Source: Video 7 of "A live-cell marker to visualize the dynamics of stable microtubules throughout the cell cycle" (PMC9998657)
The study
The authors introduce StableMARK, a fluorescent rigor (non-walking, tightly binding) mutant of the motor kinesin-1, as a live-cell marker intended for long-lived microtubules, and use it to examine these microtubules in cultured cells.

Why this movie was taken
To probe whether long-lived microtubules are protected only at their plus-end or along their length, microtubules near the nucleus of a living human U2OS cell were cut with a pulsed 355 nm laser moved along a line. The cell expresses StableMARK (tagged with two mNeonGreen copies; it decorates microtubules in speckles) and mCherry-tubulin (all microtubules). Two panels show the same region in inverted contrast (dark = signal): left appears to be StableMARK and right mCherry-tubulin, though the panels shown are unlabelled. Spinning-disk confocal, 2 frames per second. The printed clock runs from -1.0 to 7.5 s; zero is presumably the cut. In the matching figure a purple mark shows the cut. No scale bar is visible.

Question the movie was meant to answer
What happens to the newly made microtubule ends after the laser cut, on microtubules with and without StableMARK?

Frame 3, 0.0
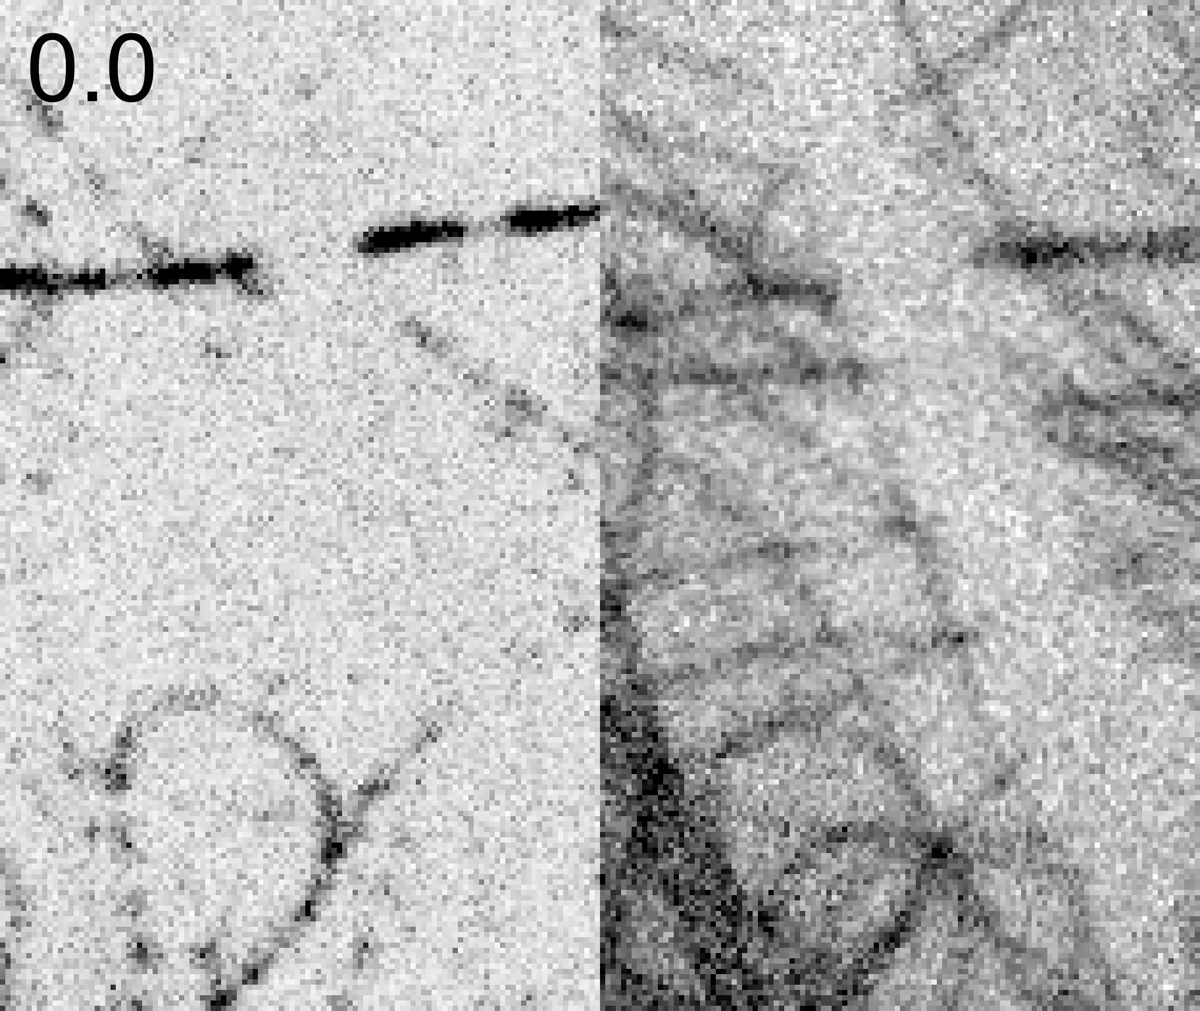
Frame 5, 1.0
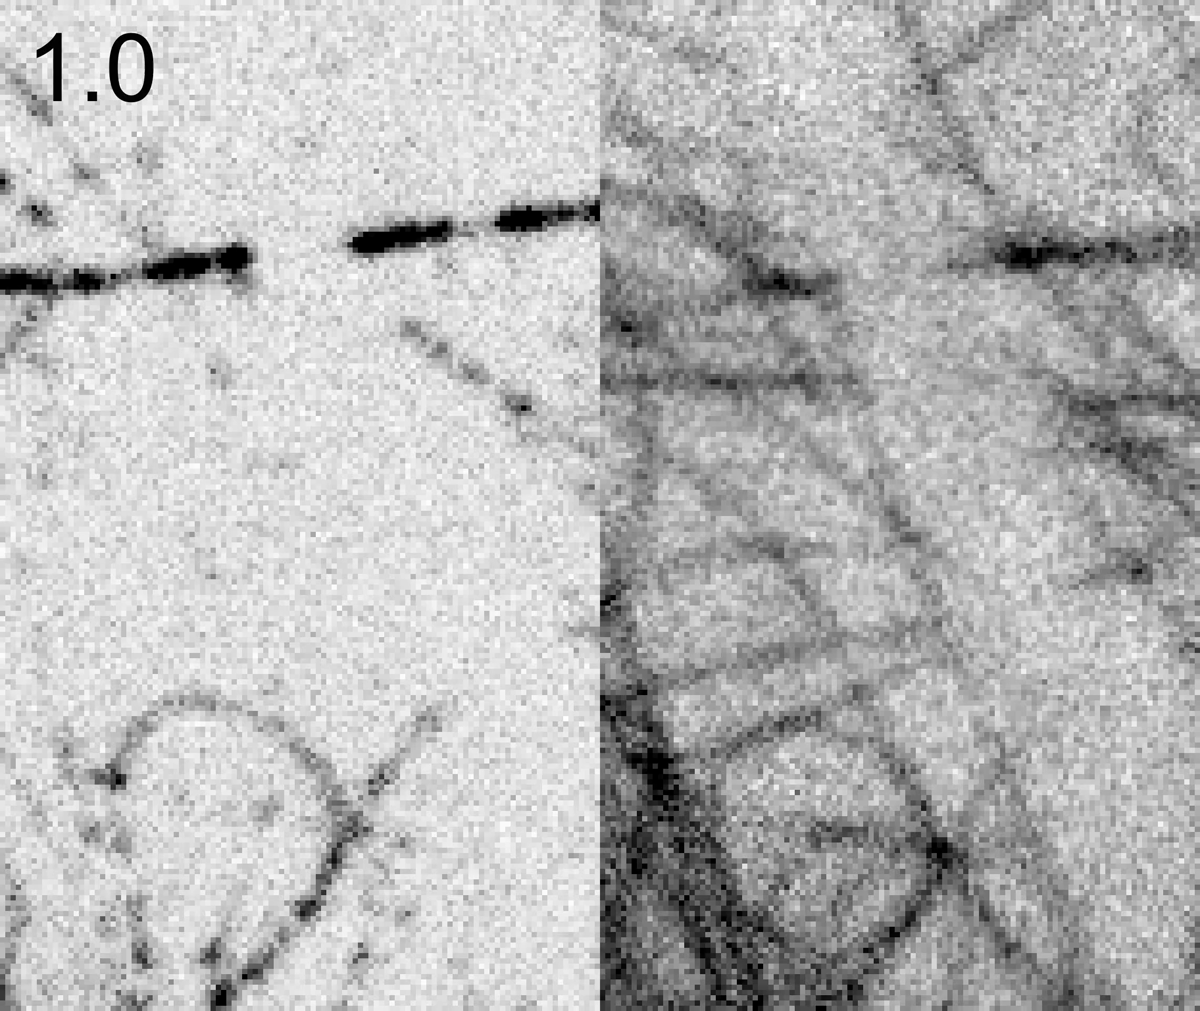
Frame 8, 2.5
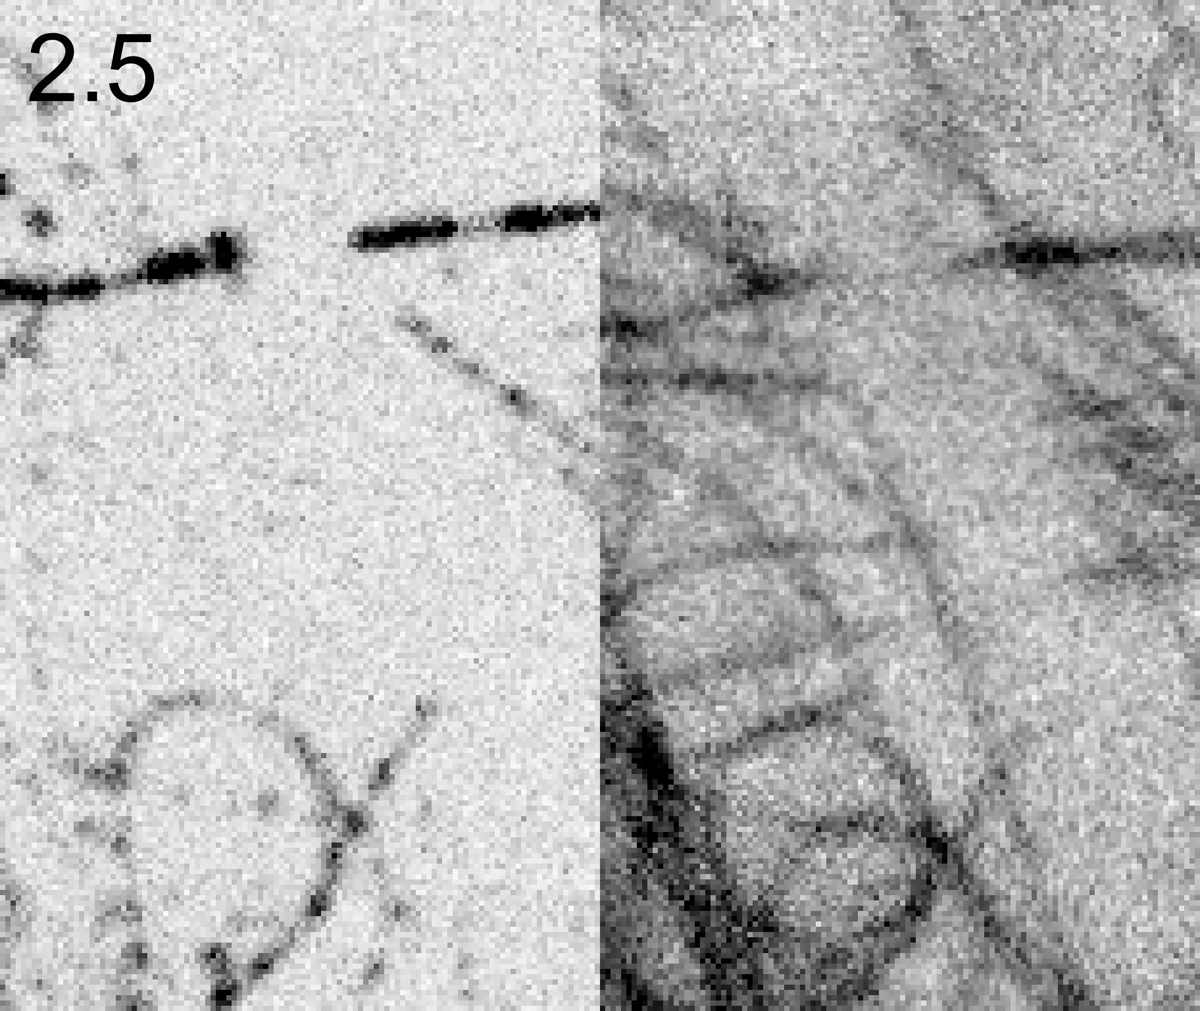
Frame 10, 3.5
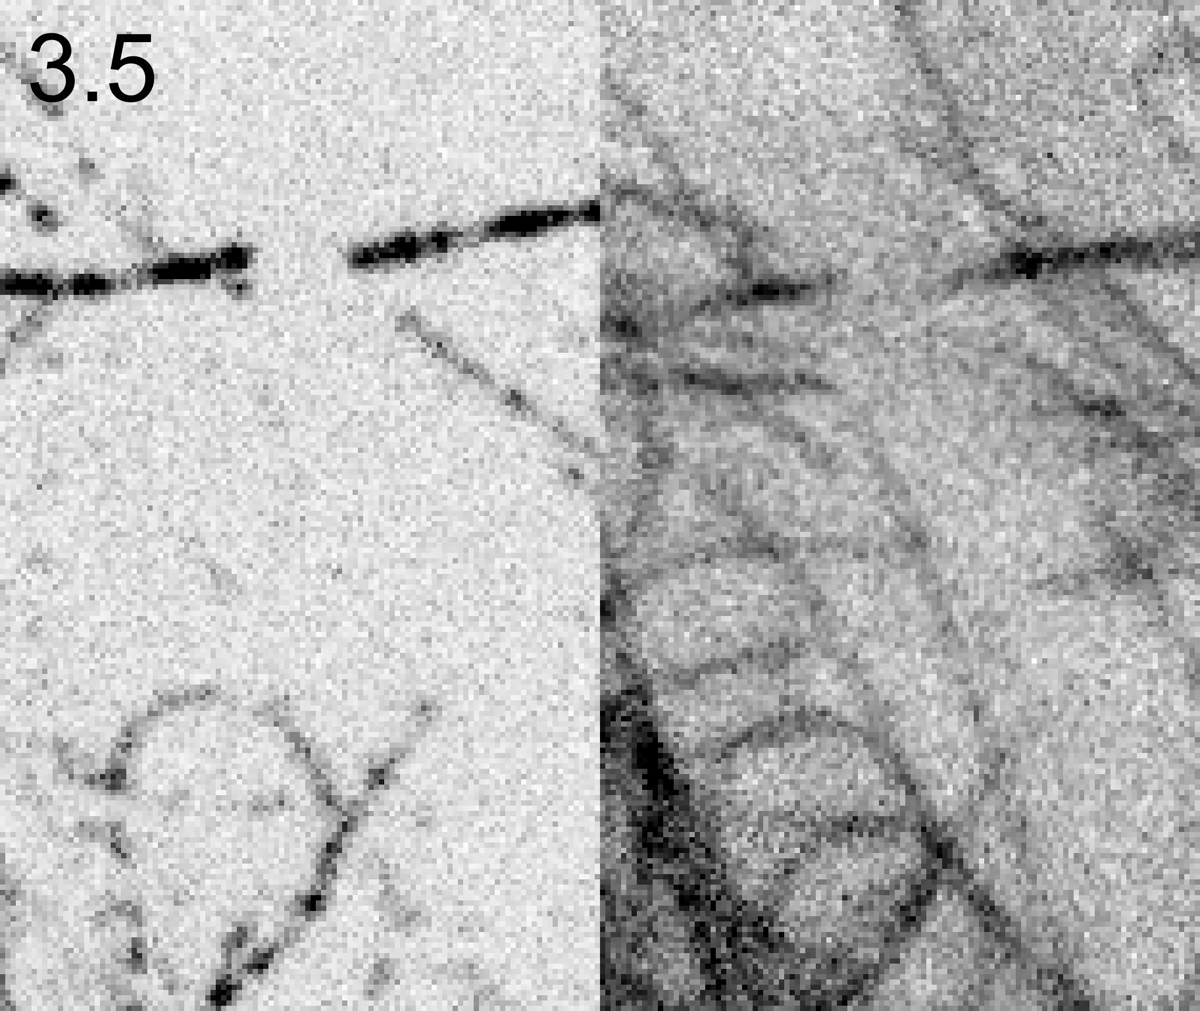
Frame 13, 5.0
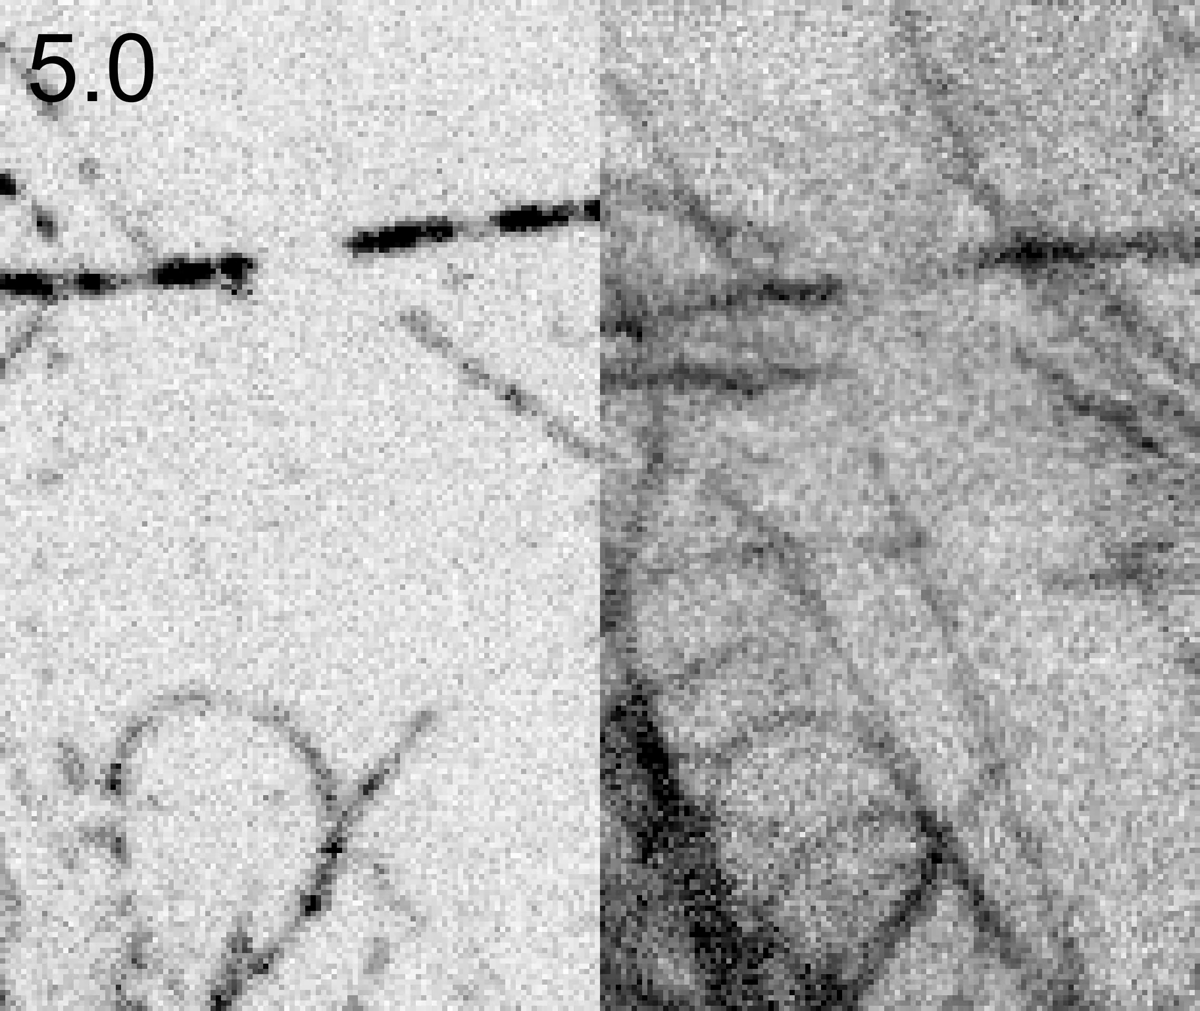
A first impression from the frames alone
A poorly marked stump may shrink briefly, stop and creep back toward the cut, which would be a rescue. Frames: the mCherry-tubulin end is farthest into the corridor at 0.0 s. By eye it draws back by a few tenths of a micrometre (perhaps 0.6 µm, scaled from the optical width of a microtubule) by about 2.5 to 3.0 s. It then seems to regain roughly half of that by 6.0 to 7.5 s. The heavily marked end just above it changes less over the same time. Established: microtubules can be rescued, and islands of GTP-tubulin or bound CLASP can stop shrinkage inside a shaft. Inference: this shaft may contain a rescue site without clear StableMARK, so the marker would not report all protected lattice. A stable minus-end does not easily explain loss followed by recovery, although sliding would. Moderate confidence in the early loss, low in the return.

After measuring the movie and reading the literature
Cut microtubule end: retreat confounded, late regain real
After a laser cut, one microtubule end without the stability marker seemed to shrink and creep back; about half of its early shrinkage in two frames disappears once a crossing microtubule is modelled, while a small late regain of about a quarter of a micrometre is real signal whose cause cannot be told from this one movie.

First, what could not be done: this is 1 stump in 1 movie, no other supplied movie contains a cut, and there is no EB3, CLASP, polarity or shaft fiducial. The sliding test was inconclusive at the step that matters. Rescue therefore cannot be shown.

A new plus end normally shrinks fast and a new minus end often persists (source). The reader saw an unmarked stump apparently shrink, stop and regrow. Naive fits agree: about 0.6 µm back by frames 8-9 and 0.25-0.3 µm forward by frames 14-18. The shaft has no StableMARK above background.

The early retreat is confounded. An oblique microtubule crosses the tip, and its part above the stump fades to noise by frames 6-7, when the edge jumps back. With that microtubule in the fit, the end in frames 4-5 moves from 49.5-51.5 to 45-46, leaving about 3 px (0.2 µm) of retreat to 42-43. Against this reading, frame 3 still fits at 54, a low-threshold edge still retreats, and a simulated crossing of amplitude 30 moves the fitted end by only 1.4 px. Some true early loss is likely.

The late regain holds up as signal: 25 units, above all 36 empty sites (0.9 ± 4.1), and 42.4 to 46.0 in the crossing-aware fit. The neighbouring marked stump does not share it. My first draft said that stump's tubulin edge swung by 8-10 px; this was a failure of the single-step fit, because a threshold edge along its StableMARK track stays near 43-49. The correction favours the reader somewhat, so I raised the rescue probability from 0.12 to 0.18.

Growth is still not shown. The stump shifts about 2 px sideways at about the same time, and a companion microtubule, sliding or relaxation could each bring signal to the tip. Drift is excluded (at most 0.2 px).

What is seen: an unmarked stump persists for 7.5 s, its early loss is smaller than it looks in frames 4-5, and it gains about 0.24 µm of signal late. What is inferred: a persistent minus end is the ordinary reading; the authors themselves cite a subset of unmarked microtubules resisting cutting. Fig. 6B shows this stump without an arrow, Fig. 6C counts marked microtubules only, and Fig. S5A shows a different, marked end. Rescue after severing is known in vitro (PMC7280784: 19% with tubulin alone, 47% with CLASP2α), so even the favourable reading would be a single new case of a known kind.

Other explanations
1. Brief shrinkage then regrowth from a protected or rescue site (about 0.2). FOR: residual 3 px loss, late regain specific to this stump and not to its neighbour, no StableMARK above background, rescue after cutting known in vitro. AGAINST: one stump, loss phase confounded, no EB3 or CLASP, no polarity.
2. Companion microtubule in a bundle shrinking or growing beside a stable one (about 0.15). FOR: forked look in frame 13. AGAINST: strands unresolved.
3. Sliding or sideways relaxation (about 0.25 for the late regain). FOR: the stump moves from row 72.5 to about 70.5 at about that time. AGAINST: the neighbouring StableMARK end moves under 0.5 px in x. The shaft-pattern test was inconclusive exactly at that step (best -7 px, r 0.35, opposite in sign).
4. Crossing plus contrast change explaining everything, including the return (about 0.1). FOR: overlap and background change measured. AGAINST: frame 3, residual retreat and late gain.
5. Drift or noise alone (<0.05): drift at most 0.2 px; late gain about 6 control SD.

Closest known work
PMC7280784 (opened), nearest: laser-severed microtubules in vitro; tubulin alone, 81% of new plus ends depolymerise to the seed and 19% are rescued along the lattice; with CLASP2α 53% regrow at once and 47% are rescued. Same: cutting followed by rescue. Differs: isolated filaments, kymographs, no StableMARK. What would be new is only a possible example in a cell on a shaft without StableMARK, unproven.
PMC3260198 (abstract only): slowly hydrolysable GTP-analogue islands promote rescue in vitro.
PMC13229199 (abstract only): spastin nanodamage and GTP islands promote rescue.
PMC11471893 (abstract only): StableMARK microtubules have expanded lattices.
Jiang et al. 2014: known only through the source; not found by search.

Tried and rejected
Withdrawn from my first draft: the claim that the neighbour's tubulin edge makes the same 8-10 px excursion. A threshold edge along its StableMARK track does not show it. Fixed-row kymographs used a wrong native pixel size, replaced in checks. Whole-field drift rejected. Noise as cause of the late gain rejected. Shaft-pattern correlation for sliding inconclusive. A first joint fit returned no output and was rerun in a simpler form; a first drift script failed, rerun in a check. EB3, CLASP and shaft fiducials cannot be tested in this movie. Bleaching or dark-state recovery of mCherry near the cut was not testable.

